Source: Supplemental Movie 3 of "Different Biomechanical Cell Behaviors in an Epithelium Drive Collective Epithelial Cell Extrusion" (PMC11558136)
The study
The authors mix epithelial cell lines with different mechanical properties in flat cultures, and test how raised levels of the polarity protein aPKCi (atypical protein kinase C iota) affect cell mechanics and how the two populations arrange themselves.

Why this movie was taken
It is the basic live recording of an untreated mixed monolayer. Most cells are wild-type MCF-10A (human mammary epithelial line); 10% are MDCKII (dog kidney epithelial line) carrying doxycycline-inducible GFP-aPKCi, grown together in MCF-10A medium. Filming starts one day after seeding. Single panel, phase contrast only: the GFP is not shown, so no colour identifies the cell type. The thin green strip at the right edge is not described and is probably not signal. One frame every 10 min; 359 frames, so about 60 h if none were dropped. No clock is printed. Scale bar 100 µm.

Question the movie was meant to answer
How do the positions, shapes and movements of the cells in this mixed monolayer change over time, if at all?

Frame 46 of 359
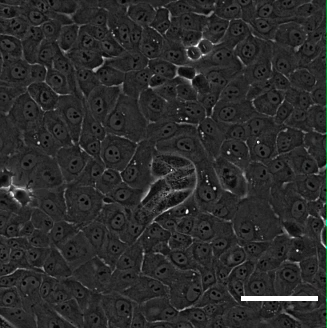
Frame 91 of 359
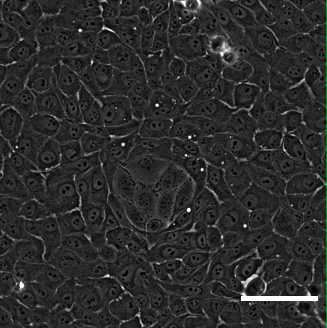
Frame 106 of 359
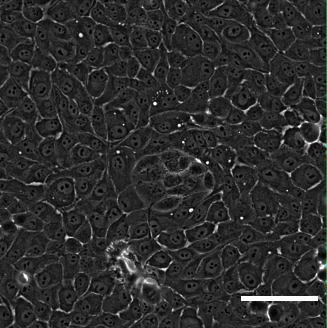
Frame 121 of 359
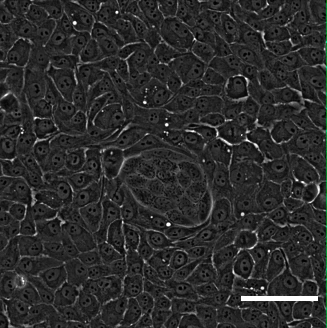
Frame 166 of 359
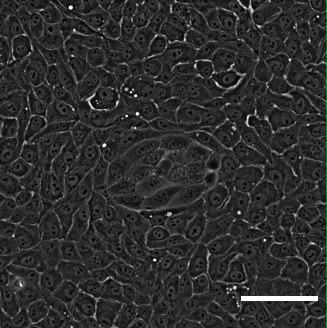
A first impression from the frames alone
The island contracts and re-spreads with its cell cycle, and the pulse weakens as synchrony fades. Seen: the island is broad at frame 11, compact at 31-41 and re-spread by 52-91; broad at 93, small and lumpy at 103-106 and re-spread by 113-121. Shape is disturbed again around 174-185, but round four (about 256-272) changes the outline little. At frame 31 it already looks compact before all its cells are visibly rounded, so contraction may begin ahead of mitosis. Inference: synchronous loss of spread area could pump the boundary and stretch MCF-10A neighbours periodically, and desynchronised divisions would average this out.

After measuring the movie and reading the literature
Small cell islands shrink when their cells divide
One small island of kidney cells lost roughly half, then a third, then 12-23% of its spread area around three successive rounds of cell division, but an island treated with a division blocker shrank just as strongly twice with no division in it, so shrinking goes with division in this one island without being specific to it.

What speaks against the claim comes first. In the mitomycin C movie a small island of about five cells went from 4030 to 2290 um2 in nine frames, recovered to 4090, and fell to 2450 by frame 32. I viewed every frame from 1 to 40 and no cell inside it divided. In movie 4 a larger island with scattered divisions lost 28 per cent and recovered. So 2 of 2 testable movies show comparable pulses without a synchronous division round, which meets part of the first reader's own refutation. Mitomycin may change contractility itself, so this control is not perfect.

The observation itself stands, for one island. Its area fell from about 5400 to 3000 um2 (frames 21 to 33-42), from 8080 to 5470 (94-103), and from 12700 to 9750 (160-174), and did not fall in the fourth round. Flow divergence and an edge tracker give the same order, though both lean on my outlines and put the third dip at only 12-13 per cent. There are no repeated frames and almost no drift.

All three dips sit on division rounds scored by eye: frames 32-42, 97-118 and 165-190. Round four is spread over about nine hours. Rounding of single cells plausibly supplies much of the loss: with four or eight cells, a few rounded ones matter, and daughters re-spread. That is inference; footprints were not measured. The statistical link is not significant (r = -0.58, p = 0.06). A smaller dip at frames 127-139 has no division round.

Contraction ahead of visible mitosis occurs in 1 of 3 dips, where a fifth of the area is gone by frame 28, just after a neighbour divides against the island. The mitomycin island began shrinking in the same way with no division to follow. Neighbours stretch in 1 of 3 dips. The fading cannot be assigned to lost synchrony, because cell number, density and confinement change with it.

The paper plots cluster area and velocity, notes strong early fluctuation, and shows mitomycin area going up and down, but does not link area to division rounds; its averaged plots would hide pulses. Rounding MDCK cells that deform neighbours, with daughters returning to the space, is established (PMC4696517, opened). What remains is one island's summed effect: a new, small case of a known behaviour, with cause, force and cell-cycle phase untested.

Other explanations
1. Division-independent contraction that coincides with mitosis here (about 22% as sole cause). For: 2 of 2 mitomycin pulses and movie 4. Against: all 3 large drops in the main movie fall at division rounds.
2. Contraction programmed in G2 or prophase (about 8%). For: round 1 only (1 of 3). Against: rounds 2 and 3; the same early shrinkage occurs in the mitomycin island with no later division.
3. Squeezing by, or interaction with, a neighbour. For: an MCF-10A cell divides against the island at frames 20-24, and a neighbour rounds against the mitomycin island at 28-31. Against: the mitomycin island was already shrinking at 25-27. A contributor at most.
4. Fading because synchrony is lost, versus larger cell number, density or confinement: cannot be separated in one island. Movie 4 speaks against synchrony being needed.
5. Drift, focus or outline error: not the main cause.

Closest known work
PMC4696517 (opened, passages): mitotic MDCK cells round by actomyosin contraction and hydrostatic pressure, deform adjacent cells in a monolayer, and daughters return to the confined space. Same: rounding and return in MDCK. Differs: single cells, no whole-island area. Left as new: only the size of the summed effect in one small island, three rounds.
PMC11558136 (source, opened): cluster area over time, not linked to division rounds.
PMC7614879 and PMC7539203 (abstracts only): rounding and re-spreading in Ras-expressing cells; rounding strength in breast epithelial cells. No island.
Four searches, titles and abstracts of openly licensed papers only, found no island-scale area pulse tied to division synchrony; this is not proof of absence.

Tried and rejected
Came out against the claim: division needed for pulses (mitomycin, 2 of 2 contractions without division, every frame 1-40 viewed); synchrony needed (movie 4, -28%); contraction leads mitosis (1 of 3); periodic neighbour stretch (1 of 3); statistical link (p = 0.06). Non-mitotic dip of about 8% at 127-139. Rejected as main cause: drift and outline error. Not run: blinded tracing, several untreated islands, full mitotic scoring in movie 4, G2 markers, traction. Mitomycin can itself alter contractility and spreading, so it is an imperfect control.

